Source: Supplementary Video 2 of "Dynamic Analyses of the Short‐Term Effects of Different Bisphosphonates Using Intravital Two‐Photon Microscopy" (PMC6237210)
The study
The authors use intravital two-photon microscopy in living, anaesthetised mice to film mature osteoclasts (bone-resorbing cells) on the inner surface of the skull bone, and ask how three bisphosphonate drugs act on these cells within hours of one intravenous injection.

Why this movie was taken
It is the condition without bisphosphonate, for comparison with movies of drug-treated mice. The mice are 8-week-old a3-GFP knock-in females, given daily RANKL injections starting 2 days before imaging to produce osteoporotic conditions. Green is GFP fused to the a3 subunit of the V-type proton pump (H+-ATPase), which is abundant in mature osteoclasts; it shows both the cells and where the pump lies within them. Single panel, green channel only. The printed clock (h:mm:ss) runs from 0:00:00 to 0:20:00; playback is 300×. Scale bar 50 µm.

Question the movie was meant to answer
Without drug, how do the shape and position of mature osteoclasts, and the distribution of the proton pump signal inside them, behave over 20 minutes?

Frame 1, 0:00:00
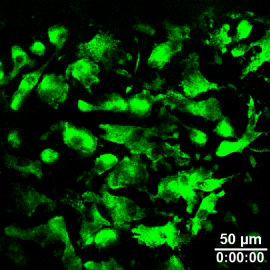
Mature osteoclasts are crowded along the inner surface of this mouse's skull, an abundance that fits the RANKL injections, since RANKL drives myeloid precursors to fuse into these large, multinucleated resorbing cells. To dissolve bone, an osteoclast seals its edge against the matrix with an actin ring and inserts V-type proton pumps into the ruffled border inside it. The pumps acidify the sealed space, so mineral dissolves and secreted proteases such as cathepsin K can digest collagen. The pumps reach that membrane on lysosome-related vesicles, so a3-GFP marks both the vesicle store and the pumps already delivered.

At the start the population is mixed. Some cells are compact and rounded, with dense pump signal throughout; others are spread 30–40 µm wide with frayed, finger-like margins, and several are stretched into long processes that approach their neighbours. Pump is uneven within many cells, concentrated in one patch or along one edge, and unlabelled round gaps are probably nuclei. The spread, ragged cells may be crawling and the smoother ones resorbing, but one time point cannot tell, and cell depth also affects brightness. The next 20 minutes, without bisphosphonate, will show how much shape, position and pump distribution change on their own.

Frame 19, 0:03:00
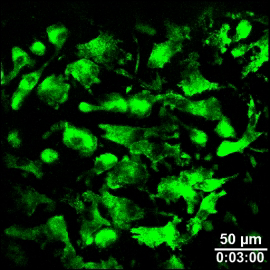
Over these three minutes the osteoclasts remodel their edges while their cell bodies stay almost in place, as expected for large adherent cells whose actin-rich margins turn over faster than the whole cell can crawl. The clearest change is at the blunt tip of a long cell: its projecting corner draws in by 2–3 µm, mostly in the first minute, so the tip rounds into a bulb on a thin neck. A triangular cell does the opposite and pushes out one frayed side by about 3 µm. The brightest ragged cell partly fills a pump-poor patch in its interior, so pump-bearing vesicles or cytoplasm can shift inside a cell that stays put. Local protrusion and retraction, driven by actin and myosin, probably underlie the edge changes, though small shifts in depth could add to them.

The ragged cell near the centre only rearranges small pump-bearing points along its fringe. The compact, rounded cells barely change, which supports a mixed population but does not prove that they are resorbing. Most cells also keep their own pump pattern, including one with sharply separate dense and sparse halves, so there is no wholesale redistribution of the pump on this timescale; vesicle traffic could continue unresolved beneath that steady pattern.

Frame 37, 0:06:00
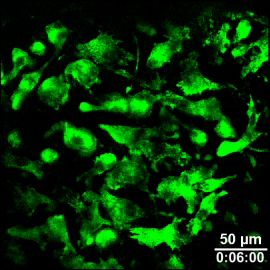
The osteoclasts keep reshaping their margins while staying in place, and nearby edges do opposite things. In the wedge-shaped cell near the centre, the forked, ragged end draws in its lower prong by roughly 4–7 µm, mostly between 3:00 and 5:00, and becomes a single smooth taper. The cell's remaining tip does not measurably move, so it is probably still anchored while the other side lets go and contracts. As the prong withdraws, the pump signal becomes denser along that margin than in the cytoplasm behind it, which reverses the earlier pattern. Membrane and cytoplasm may be piling up at the contracting edge, or vesicles may be gathering there.

Elsewhere, one long process pulls back by about 2 µm, while the triangular cell's frayed side advances by nearly as much and gains pump signal. The ragged central cell carries small pump-bearing points around a gap at its far end. Compact cells mostly hold their shape, and most dense pump regions stay where they were. An edge can therefore move without the cell's main pump store relocating, but the wedge shows that local pump density can change together with its margin.

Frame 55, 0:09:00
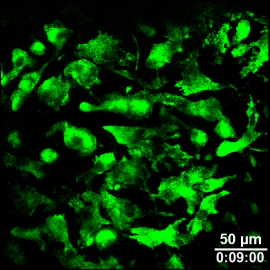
The osteoclasts continue local turnover, and this interval shows that an attachment which holds for minutes can still give way. The wedge-shaped cell, whose forked end lost its lower prong earlier, now pulls in the tip that remained by 3–4 µm, starting after 7:00. I suggested that tip was anchored; if so, the anchorage was temporary. The long process that had been shortening retracts a further 3 µm and ends more bluntly, so some retractions persist rather than reversing at once. Other margins advance: a rounded cell in the upper-left group pushes out a short point. The brightest ragged cell draws one of its arms out into a thin tether whose tip reaches about 4 µm farther.

Pump patterns also shift inside some cells. In the spread central cell the signal sharpens into small dense spots along one edge. These could be clustered vesicles or a membrane fold, and they do not by themselves show delivery to a ruffled border. In the large rounded cell above the bulb-tipped process, a dim round area opens within the dense signal, perhaps where a nucleus lies, leaving a pump-rich arc beside it. Nearby, the loop of the lacy cell partly closes. Most cell bodies stay put, still favouring remodelling in place over migration.

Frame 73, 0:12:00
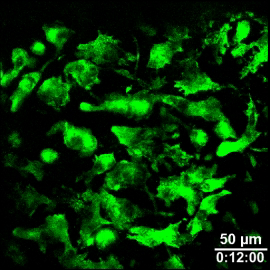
The wedge-shaped osteoclast is now clearly withdrawing. Its tapered end pulls in by a further 7–8 µm, about twice the previous interval's retraction, and blunts while its pump-rich body stays roughly in place. The retraction is progressive, and the rounding suggests that the membrane settles back under tension as adhesions let go and actomyosin contracts, though this movie labels neither.

Other contacts are made and lost. The brightest ragged cell's stretched arm breaks: its shaft draws back and leaves a pump-bearing remnant, 2–4 µm across, where the tip had been. The multi-armed cell above it draws in the finger that had reached a thin strand by about 6 µm; the strand remains beyond it. Near the upper cells, a pump-bearing process instead closes the last gap to another thin strand. None of these contacts shows fusion.

The spread central cell loses its small upper point and becomes rounder there. Its two main edge spots resolve into one compact, brighter spot, while its central pump patch fades toward a faint arch. This looks like local redistribution of the pump, but a change in the cell's height could contribute. In the large rounded cell, the dim area deepens as pump signal appears along its lower margin. These changes remain cell by cell, without coordination across the population.

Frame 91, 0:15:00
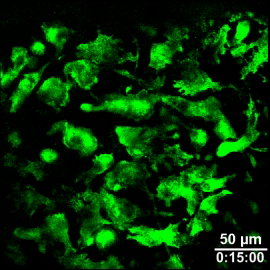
The wedge-shaped osteoclast keeps withdrawing, but more slowly: its tip gives up about 4 µm, roughly half the previous interval's distance. The retreat is spread across the three minutes, so this is sustained retraction rather than one sudden detachment. The narrow tip has become a broad, blunt edge, probably because little slender process is left to pull in and the wider margin has more adhesion to resist contraction. Its interior pump signal dims behind a margin that stays dense, as would happen if the cell flattened behind its contracted edge; vesicles moving toward that edge could add to this.

Beside the thin strand near the upper cells, the process that had already bridged the gap becomes denser at the contact and keeps side branches. The triangular, comb-edged osteoclast below sharpens its fingers on one side while its opposite, fainter side looks broader; a small tilt or depth change could contribute to that broadening.

In the large rounded cell, the dim area and bordering arc persist, so that new pump pattern lasts for minutes, as does the single dense spot in the spread central cell. The smallest round cells remain stable, consistent with local, cell-specific remodelling without drug.

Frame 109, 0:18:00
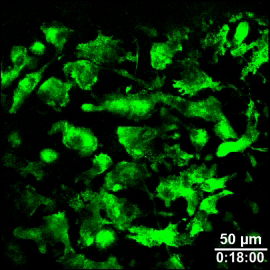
The wedge-shaped osteoclast's retraction nearly stalls: its blunt edge gives up only about 2 µm, against about 4 µm in the previous interval. Contraction has probably come into balance with adhesion beneath the broader edge. Its pump pattern hardly changes as the edge slows: a dense band still lines the withdrawn margin, with a dimmer interior and a faint, streaky sheet on the opposite side. A pattern that outlasts the movement is more likely to reflect a lasting change in cell thickness or vesicle position than a momentary shift in focus.

Just below, a smaller osteoclast draws in its upper corners and rounds up. Near the thin strand, the branched process loses some of its side branches and becomes a compact patch that still meets the strand, so that contact too is being reshaped within minutes, without visible fusion. The compact cell on the other side of the strand, once uniformly dense, now looks mottled with a brighter rim, so pump can be rearranged even in a cell whose position is stable. The spread central cell keeps its compact spot, and the smallest round cells keep their shape and place, so the turnover remains local.

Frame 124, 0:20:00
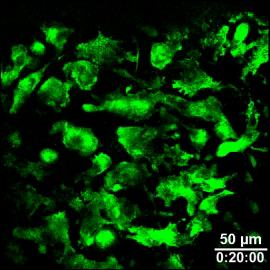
The osteoclasts end the 20 minutes still reshaping locally, with only small changes in these last two. The wedge-shaped cell's blunt edge now holds its place, and its streaky sheet and pump-rich margin persist. That supports a balance between contraction and adhesion, and makes a momentary depth change a weaker explanation for the altered pump pattern. The comb-edged cell keeps its fingers and the gaps between them, with less than 1 µm of further advance. The compact cell beside it draws its rounded lower end into a blunt point, so even a compact cell's margin is not fixed.

Without bisphosphonate, then, most osteoclasts keep their position while individual margins extend, retract and sometimes break. Most dense pump regions persist, but several cells rearrange theirs within minutes, including the wedge and the large rounded cell. The wedge-shaped cell shows that a withdrawal of more than 15 µm can also happen without drug. A drug effect would have to exceed this cell-by-cell variation. The movie does not show whether these pumps are secreting acid, so shape and pump pattern alone cannot identify the resorbing cells.

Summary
Mature osteoclasts dissolve bone by delivering V-type proton pumps, carried on lysosome-related vesicles, to a ruffled border that acidifies a sealed space. Here a3-GFP shows the pump in vesicles and membranes together, in a crowded population of compact, spread and elongated cells. Over 20 minutes most cell bodies stay in place while their margins change, probably through actin, myosin and adhesion turnover. By 6:00 the wedge-shaped cell near the centre has drawn in one prong. Its remaining tip then withdraws by roughly 16–17 µm, starting after 7:00 and fastest between 9:00 and 12:00, and holds from 18:00. A long process in the lower left shortens by about 8 µm, mostly between 5:00 and 12:00, then stops. Meanwhile the comb-edged cell advances a fringe by 8–9 µm, and a narrow arm of a bright cell on the right extends steadily by about 8 µm. Several small round cells barely change, so the activity is local rather than coordinated.

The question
The movie answers this partly. Position is clearest: comparing 0:00 with 20:00, nearly every cell body can be found again close to where it began, so there is little migration. Shape varies by cell, from stable round cells to the withdrawing wedge (6:00, 12:00 and 15:00). Over any 10 minutes, the area gained and lost at cell edges together comes to roughly a quarter of the area the cells cover, depending on where the edge is drawn. Most dense pump regions persist, but some shift locally: a dense margin forms in the wedge by 6:00, a dim area opens in the large rounded cell by 12:00, and the spread central cell gathers one compact spot by 12:00. The pump distribution is therefore broadly steady, not fixed. The cells were imaged once a minute, so faster steps are not resolved. One optical view cannot fully separate redistribution from changes in cell height or focus, or vesicle pump from ruffled-border pump. Earlier intravital work distinguishes static resorbing cells from moving non-resorbing ones (PMC6443987), but without an acid probe this field cannot assign cells to those states, and one untreated field cannot show a drug effect.

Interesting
Pump is rearranged inside cells that stay put. In the large rounded cell above the bulb-tipped process, one area loses nearly half its signal between 0:00 and 12:00 while an arc beside it dims much less and the lower margin brightens until 20:00. At the left edge, an elongated cell's process nearly doubles its signal by 15:00 as its body dims. In the comb-edged cell, signal rises along the advancing fringe and falls in the middle. I am confident of the changes, not of their cause: vesicle transport and flattening around nuclei could both contribute. Z-stacks with nuclear and F-actin labels and a bone-surface pH probe would separate these and show whether acid secretion changes.

One arm of the brightest ragged cell stretches to a thin tether by 9:00, then breaks by 12:00–15:00, leaving a pump-bearing remnant that stays to 20:00. It is probably a retraction fragment: at 2–4 µm it is smaller than the daughter cells, over 5 µm across, that RANKL-stimulated osteoclasts shed in mouse tibia (PMC7938889). I am moderately sure that it separates; a membrane label would show any thin connection.

Two boundaries between neighbouring osteoclasts become less distinct. The dark seam between the paired cells beside the bulb-tipped process partly fills by 11:00 but is still visible at 20:00. A compact cell on the right, faintly linked to its larger neighbour from the start, abuts it more broadly by 8:00. This could be contact, overlap or early fusion; two-colour mosaic cells imaged in depth would show whether cytoplasm mixes.

